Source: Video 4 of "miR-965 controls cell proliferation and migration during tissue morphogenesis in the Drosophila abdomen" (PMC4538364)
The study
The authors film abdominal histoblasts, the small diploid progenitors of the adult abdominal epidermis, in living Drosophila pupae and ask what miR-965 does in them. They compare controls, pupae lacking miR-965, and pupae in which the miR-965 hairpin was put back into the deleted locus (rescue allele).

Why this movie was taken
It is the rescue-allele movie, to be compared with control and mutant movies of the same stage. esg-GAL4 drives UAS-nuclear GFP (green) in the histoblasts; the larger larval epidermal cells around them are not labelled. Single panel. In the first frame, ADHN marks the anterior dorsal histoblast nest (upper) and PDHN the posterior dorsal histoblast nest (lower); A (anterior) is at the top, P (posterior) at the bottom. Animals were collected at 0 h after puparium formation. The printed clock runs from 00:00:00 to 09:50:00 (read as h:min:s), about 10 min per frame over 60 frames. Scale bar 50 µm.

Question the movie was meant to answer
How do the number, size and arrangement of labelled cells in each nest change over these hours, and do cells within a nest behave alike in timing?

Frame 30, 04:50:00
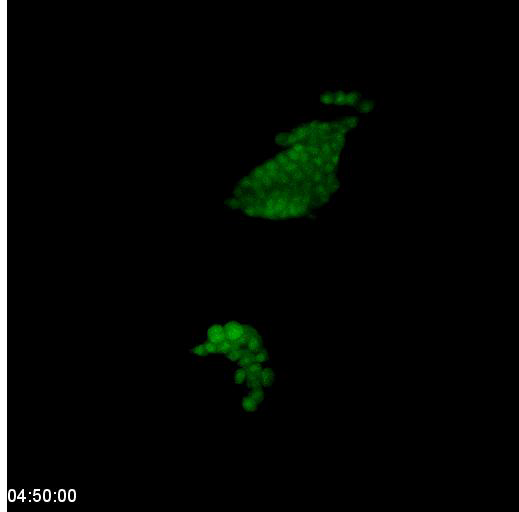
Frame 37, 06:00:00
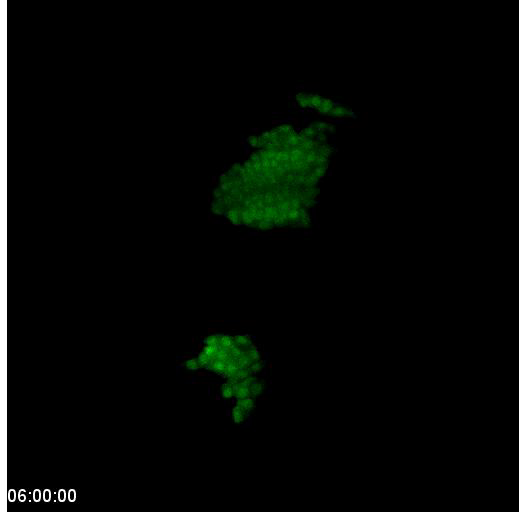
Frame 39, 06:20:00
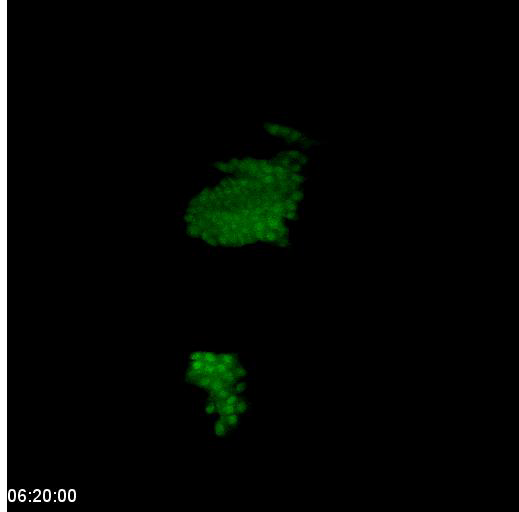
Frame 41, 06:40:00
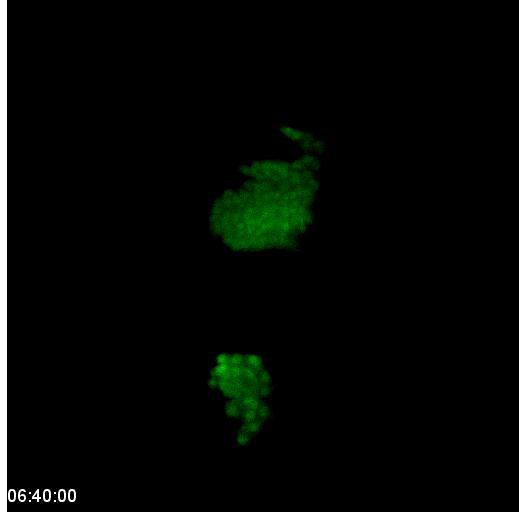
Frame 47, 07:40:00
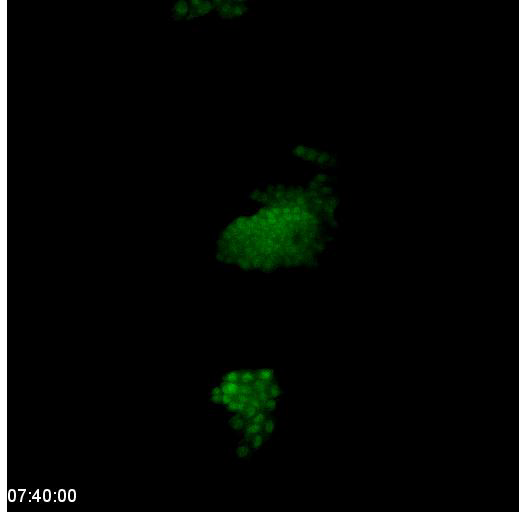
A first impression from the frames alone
A shared pause from about 06:00 to 08:10 suggests slowing set by elapsed time rather than by division count. Posterior cells slow before their third division (second ends 04:50-05:10, third starts about 08:10). Anterior cells probably make their third round on time (05:10-06:00) and only then go quiet until nuclei blur again from about 08:20. The isolated anterior cells show no clear division between 04:00 and about 09:10. Groups with different division histories are therefore quiet in the same window. Stored Cyclin E running out after a fixed number of cycles would predict slowing at the same cycle number in both nests, although differing stores could also fit. A systemic cue, such as the hormone low known to follow the pulse at puparium formation, would fit a shared window. This is inference: the anterior third and fourth rounds are not counted, and imaging stress could also slow all groups.

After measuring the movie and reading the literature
Late third division, but no proven shared pause
In one fly pupa, five outlying posterior precursor cells that could be followed stayed undivided for over three hours after dividing about every two hours, but a pause shared by all cell groups is not shown, because one posterior cell probably divides inside the window and the anterior nest becomes unreadable just then.

Histoblasts leave a long arrest at puparium formation and divide about three times with little growth. The first reader proposed that in the rescue pupa all groups stop between about 06:00 and 08:10, and that elapsed time rather than division number sets this. The decisive test, single anterior nuclei followed through the window, cannot be run, and animal ages cannot be aligned.

What is real is a long third wait in posterior outliers. They divide at 02:30-02:40 and 04:20-05:00. About eight daughters are expected; five are resolved, and five of five remain single from about 05:00 to 08:20. One is followed to division at 09:10-09:30 and one more probably divides at about 08:50. Automatic counts scatter between 5 and 8 in this period and reach 9-10 afterwards.

The shared pause is not shown. One left-tip cell of the posterior cluster probably divides at 06:10-06:30, about 2.2 h after its previous division, although the tissue is moving. The anterior nest is unreadable: both nests are displaced from 06:00, area falls by about a fifth and coarse peaks from 44-51 to about 30, then both recover. Against my reading, the finer count stays flat in the window and the isolated anterior group shows no clear division, so a real anterior quiet is not excluded.

Other movies do not settle it. The control anterior nest has a mitotic wave at 06:20-08:00, but its abdomen shifts only after about 08:40, so it may be younger at the same clock. In the mutant most third divisions come at 05:50-07:10 and both nests are then quiet, which a time gate would also give. Yet of two distal posterior cells one divides at 08:20-08:40 and the other not by 09:00, while two upper cells with second divisions at a similar time divide by about 07:00. Four cells hint that neither time nor count is sufficient.

The nearest known paper reports stored Cyclin E depleted by the third prepupal cycle with falling synchrony and speed. Another reports slowing after 3 h, a plateau at 10-14 h, and nest movement that prevents tracking. The source reports synchronous rescue divisions and shows stills without intervals. Cause is untested here.

My conclusion: a delayed third division in five posterior cells of one animal, of a known kind. The universal pause and its time-set explanation are unproven; a systemic gate keeps about 0.18.

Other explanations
A. Time-set systemic gate (for example hormone), about 0.18. For: 5 of 5 resolved outliers wait through the window; the tip cell with an earlier second division (04:00) gets through by 06:30; the mutant is quiet after about 07:10. Against: 1 probable tip division in the window; the control anterior nest divides in a wave at 06:20-08:00 (clocks not aligned); unequal waits among 4 mutant cells. No hormone or receptor test.
B. Pure count-set slowing, about 0.07. For: lengthening falls on the third cycle. Against: the tip cell (1) and probably the anterior nest go through round three after about 2 h.
C. Phototoxicity or bleaching as main cause, about 0.05. For: posterior mean intensity falls from 142 to about 65. Against: divisions resume at 08:10-09:40 under continued imaging.
D. Mechanical effect of abdominal movement, about 0.05. For: overlap in time with the wait. Against: mutant cells finish dividing at 06:40-07:10 as its shift begins; the rescue wait begins about an hour before the shift.

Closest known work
PMC2672598 (opened), nearest: three fast prepupal cycles of about 2.5 h at 1-8 h; stored Cyclin E depleted by the third prepupal cycle at 4 h, with falling synchrony and speed. Same: slowing and desynchrony at the third cycle. Left as new: only a single-animal detail, the at-least-3.3-h wait in 5 resolved posterior outliers beside 1 probable on-time neighbour in the same nest.
PMC8967408 (opened): cycle about 2.7 h before 3 h, slowing later; roughly three divisions to 10 h; plateau at 10-14 h with accumulation in G2; nests move rapidly after about 4 h, preventing tracking. Same: slowing and the imaging problem. Differs: its pause is later and follows the third round.
PMC4538364 (opened): source.
PMC5155522 (abstract only): ecdysone-linked G2 arrest in the pupal wing; another tissue.

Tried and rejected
Texture dips as a readout of rounds: they find the visible early anterior rounds and the control waves, but after 06:00 in the rescue texture falls steadily with movement, so a missing dip was not used as evidence. Coarse and fine anterior counters: both limited by overlap; the fine one stays flat in the window. Automatic outlier counts: frame-to-frame hits of 5-8 include spurious peaks between nuclei, so the 5-of-5 count was read from the images. Aligning animals by the abdominal shift (rescue from about 06:00, mutant about 06:50, control only after about 08:40): suggests different stages at the same clock, but the shift is not a validated marker. Video 10: faint histone signal, only to 08:00. Video 8: degenerating nests. Video 12: division largely blocked. A literature search on prepupal abdominal movement returned nothing relevant.

